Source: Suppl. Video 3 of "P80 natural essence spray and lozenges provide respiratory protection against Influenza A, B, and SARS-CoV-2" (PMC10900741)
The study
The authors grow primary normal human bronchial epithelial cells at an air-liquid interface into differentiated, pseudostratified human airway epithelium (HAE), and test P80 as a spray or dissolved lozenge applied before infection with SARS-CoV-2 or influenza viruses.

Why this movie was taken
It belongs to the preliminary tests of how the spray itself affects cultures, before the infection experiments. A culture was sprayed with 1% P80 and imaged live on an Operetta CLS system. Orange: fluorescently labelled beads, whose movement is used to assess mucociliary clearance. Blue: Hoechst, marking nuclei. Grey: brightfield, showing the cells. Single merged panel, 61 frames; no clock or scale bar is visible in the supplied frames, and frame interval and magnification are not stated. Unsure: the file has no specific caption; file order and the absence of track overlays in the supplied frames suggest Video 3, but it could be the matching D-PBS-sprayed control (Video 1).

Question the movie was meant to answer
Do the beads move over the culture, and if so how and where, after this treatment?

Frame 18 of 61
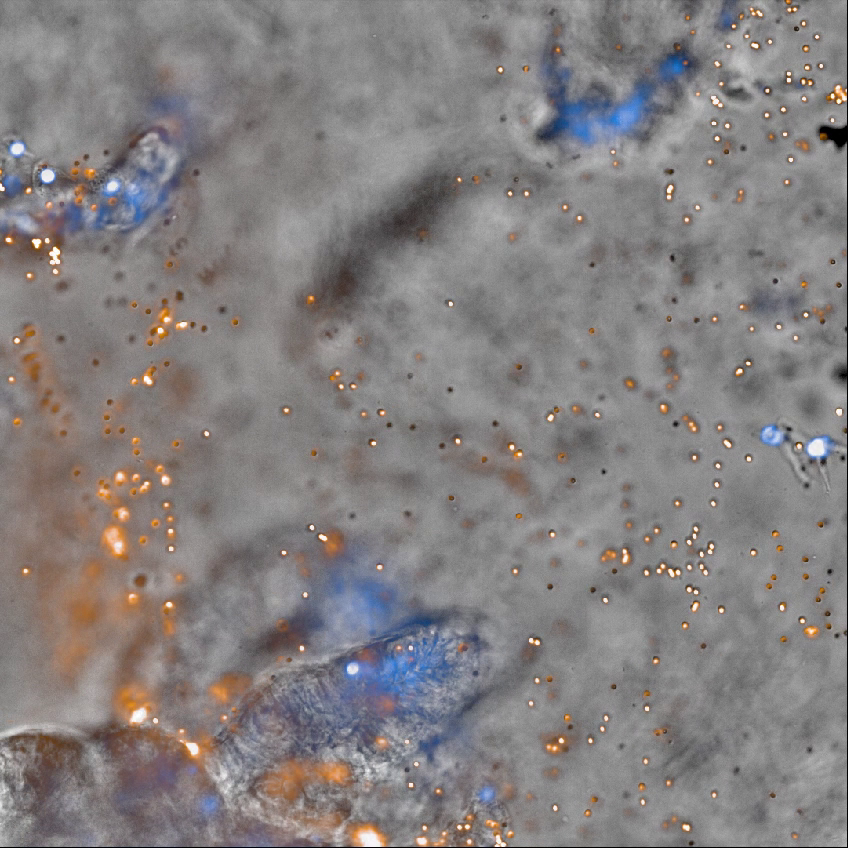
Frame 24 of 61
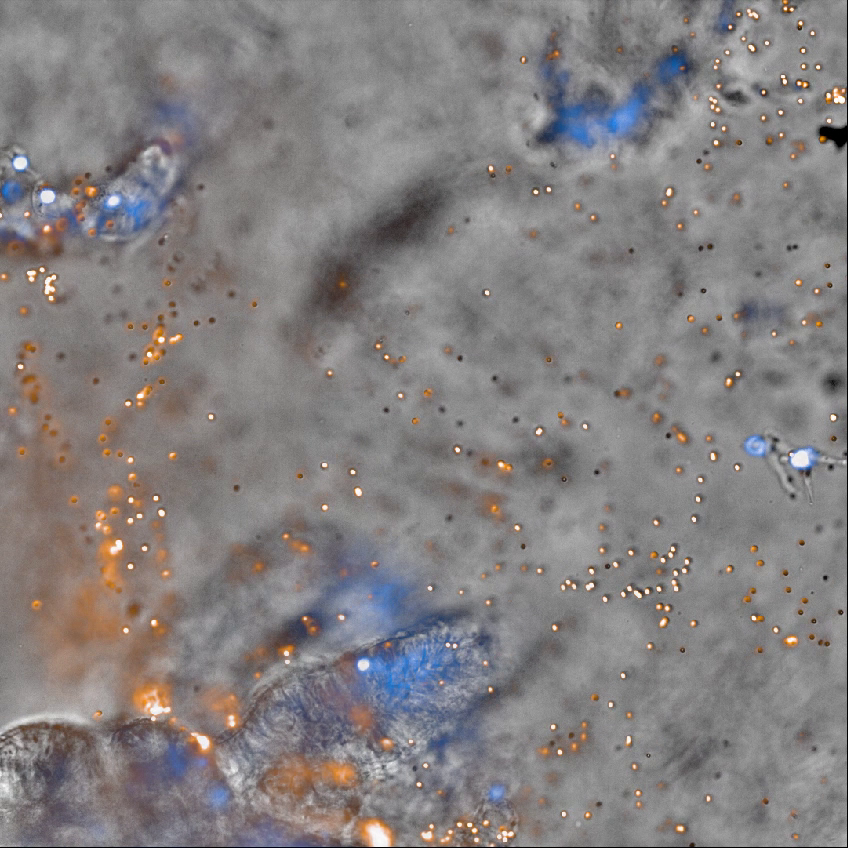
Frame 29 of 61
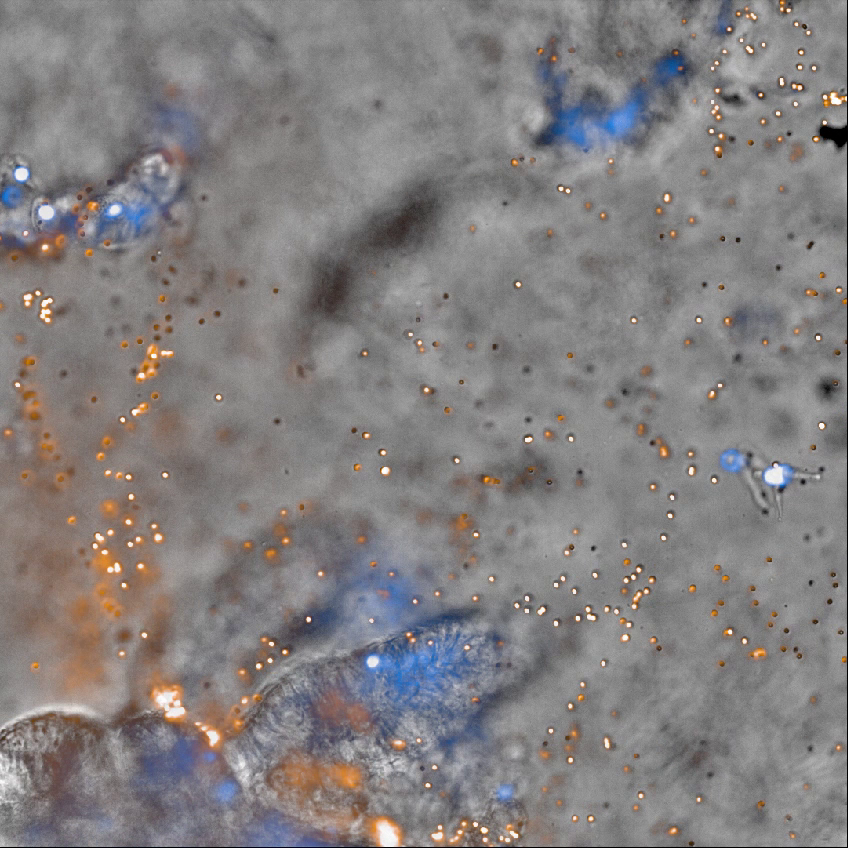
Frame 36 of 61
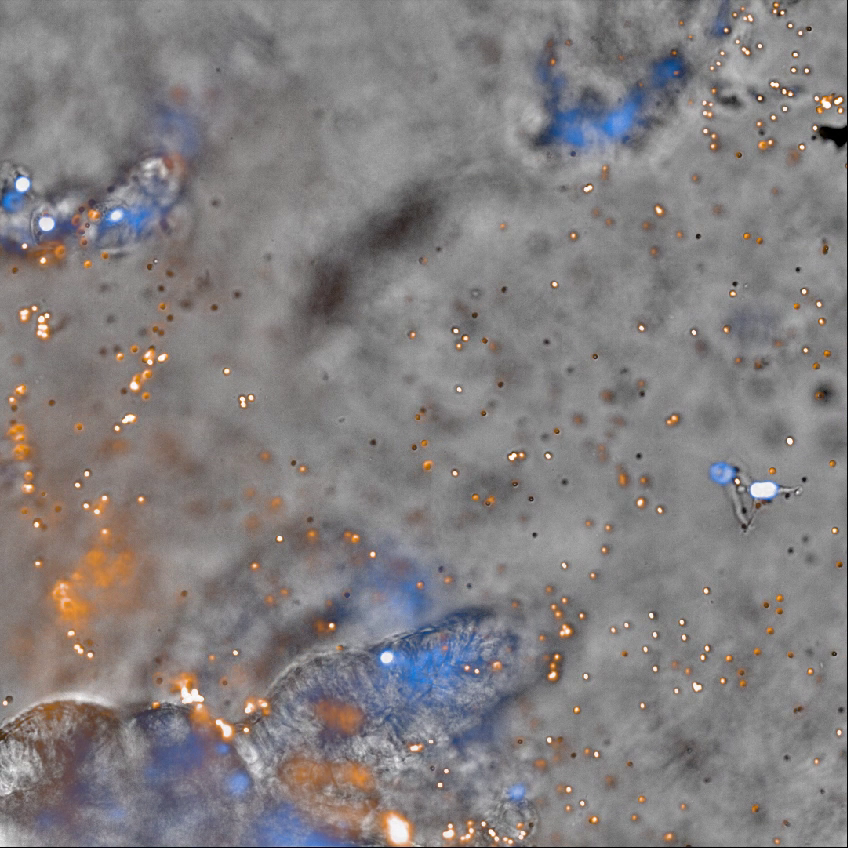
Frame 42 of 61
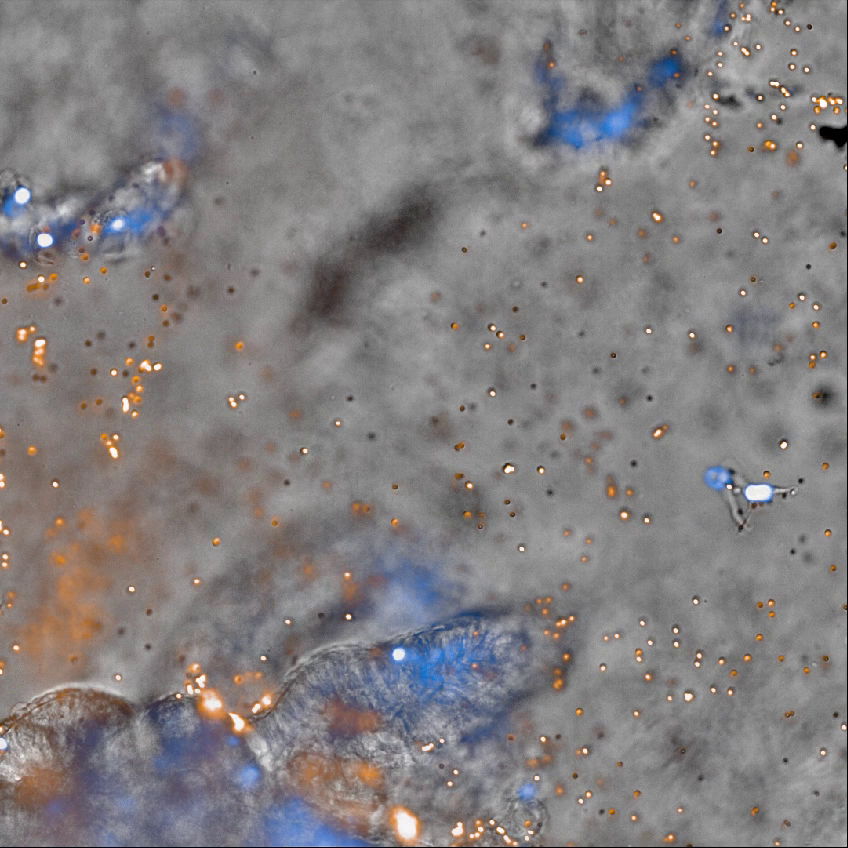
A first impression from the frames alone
Far-side fluid moves in bursts: slow build, abrupt stop, long stall, second surge. Seen: beads and the tailed cells are almost still, accelerate gradually from about 18 to 30-32, stop together by 34, remain nearly still until about 50, and surge again from about 52. The swirl on the other side of the mass keeps its pace through the stop. The slow rise and sudden stop are unlike steady ciliary transport. Inference: a mucus layer may be pulled by the mass, yield, and catch again, giving stick-slip clearance. Intermittent evaporation, settling or disturbance currents are also possible, and two bursts do not establish a rhythm.

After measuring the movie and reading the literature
Beads near airway tissue surge, halt and restart
In one treated human airway culture, beads and loose cells beside a clump of tissue moved together in a building surge, nearly all stopped within about two frames while a neighbouring stream mostly kept flowing, and later surged again with the cells leaving before most of the beads; the cause was not tested.

The cause of this event is untested: there is no mucus label, cell-free insert, time scale or second field, and the elastic test that could be run came out negative. What is seen is firm for one field.

On the far side of the tissue mass, 48 of 48 tracked beads at least doubled their speed between frames 13-16 and 22-27, and 35 of 36 then slowed at least 5-fold between 29-31 and 33-36, from 18.2 to 1.1 px/frame on median. Regional speed stayed near 1 until about 48 and rose again to 6 at 54-58; 10 of 11 trackable beads at least doubled in that second surge. The tailed cells share the first surge and stop. Over the same stop no swirl bead of 11 slowed 5-fold (2 slowed 3-fold), and 16 of 25 left-stream beads sped up, while the mass crept on. So it is not a frame-timing, stage or splice fault.

The second surge differs from the first. The mass quickens at frame 46, the cells leave at 47-50 and run at about 22-38 px/frame, and only beads within 50 px keep up (20 of 21 steps of at least 15 px/frame, against 0 of 39 at 60-130 px). The wider field follows at 54-58.

A cohesive mucus layer hitched to the mass is my leading inference, at about 40%. It fits the sheet-like motion, beads sticking to the cells, and the arrest when leading beads line up at the tip. But beads did not spring back: after a 78 px run they drifted 1.3 px further on median, with 10 of 34 going back more than 1 px. No tear is shown, since the gap predates the stop. A current steered by the moving tissue is almost as likely. Left and far speeds look opposed at the stop and second surge, but the full series gives no significant anticorrelation (p 0.31). Disturbance of the liquid remains open; a reversible jerk at 10-11 shows the layer can be shaken.

The one D-PBS field is steady, which cannot tie the bursts to P80. The paper's text and legends give mean particle speed only; the Suppl. Fig. 1b plot could not be opened. Intermittent mucus movement is already reported in piglet trachea, and abrupt recoil in cystic fibrosis pigs. This is a real event, but a modest new case of a known kind.

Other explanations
(1) A changing current steered or gated by the moving tissue, without an elastic layer: about 35%. For: coherent field, no net recoil; 16 of 25 left-stream beads sped up when the far side stopped and 15 of 16 slowed in the second surge. Against: the left and far speeds are not significantly anticorrelated over frames 12-59 (Spearman -0.27, circular-shift p 0.31), nor swirl and far (-0.18, p 0.52); cells and nearby beads differ sharply in speed in the second surge, though a depth difference could explain that.

(2) Disturbance, evaporation or meniscus motion: about 20%. For: the reversible jerk at 10-11 and the late motion up to the top-right corner. Against: swirl and mass unaffected at the first stop. The control is steady but is one field; no cell-free insert exists.

(3) Timing, stage, focus or splice artefact: under 5%. A common fault would hit swirl, left and mass alike; they differ. The layer does change focus around 30-33, which cannot cause a lateral run of 78 px.

(4) Cells swimming by their own cilia: under 5% for bead motion; for the cells' own second run it is unlikely but not excluded, since beating was not resolvable.

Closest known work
PMC5596833 (opened by passages), nearest: in piglet trachea, stained mucus bundles move 'with varying speed and intermittently', with transient MUC5AC anchoring proposed. Same: stop-go mucus transport beside other flow. Left as new: a field of beads around a tissue mass in a human culture that surges and is arrested together; mucus itself was not shown here.

PMC9060506 (opened by passages): microdisks in cystic fibrosis pigs advance and abruptly recoil, attributed to elastic strands. Same: abrupt interruption. Differs: large recoil, which is absent on median here.

PMC10661087 (not opened, abstract opening): bundled strands sticking to MUC5AC threads. Six searches gave no closer case.

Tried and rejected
Timing or stage fault: rejected. Depth selection: bright and dim beads agree, but separate depth planes were unavailable. Elastic recoil: not found on median. Tear of the sheet: not supported. Left stream as a mirror of the far side: bead counts at the stop and second surge suggest it, whole-series correlation does not. 'Swirl keeps its pace': holds through the first stop, untestable in the second surge (3 beads). Black speck as stage marker: discarded, same place in the control. First bead tracker failed at 10-11 and 29-32 and was replaced; first cell tracker had no lock before frame 22, its replacement is ambiguous at 31 and 51.

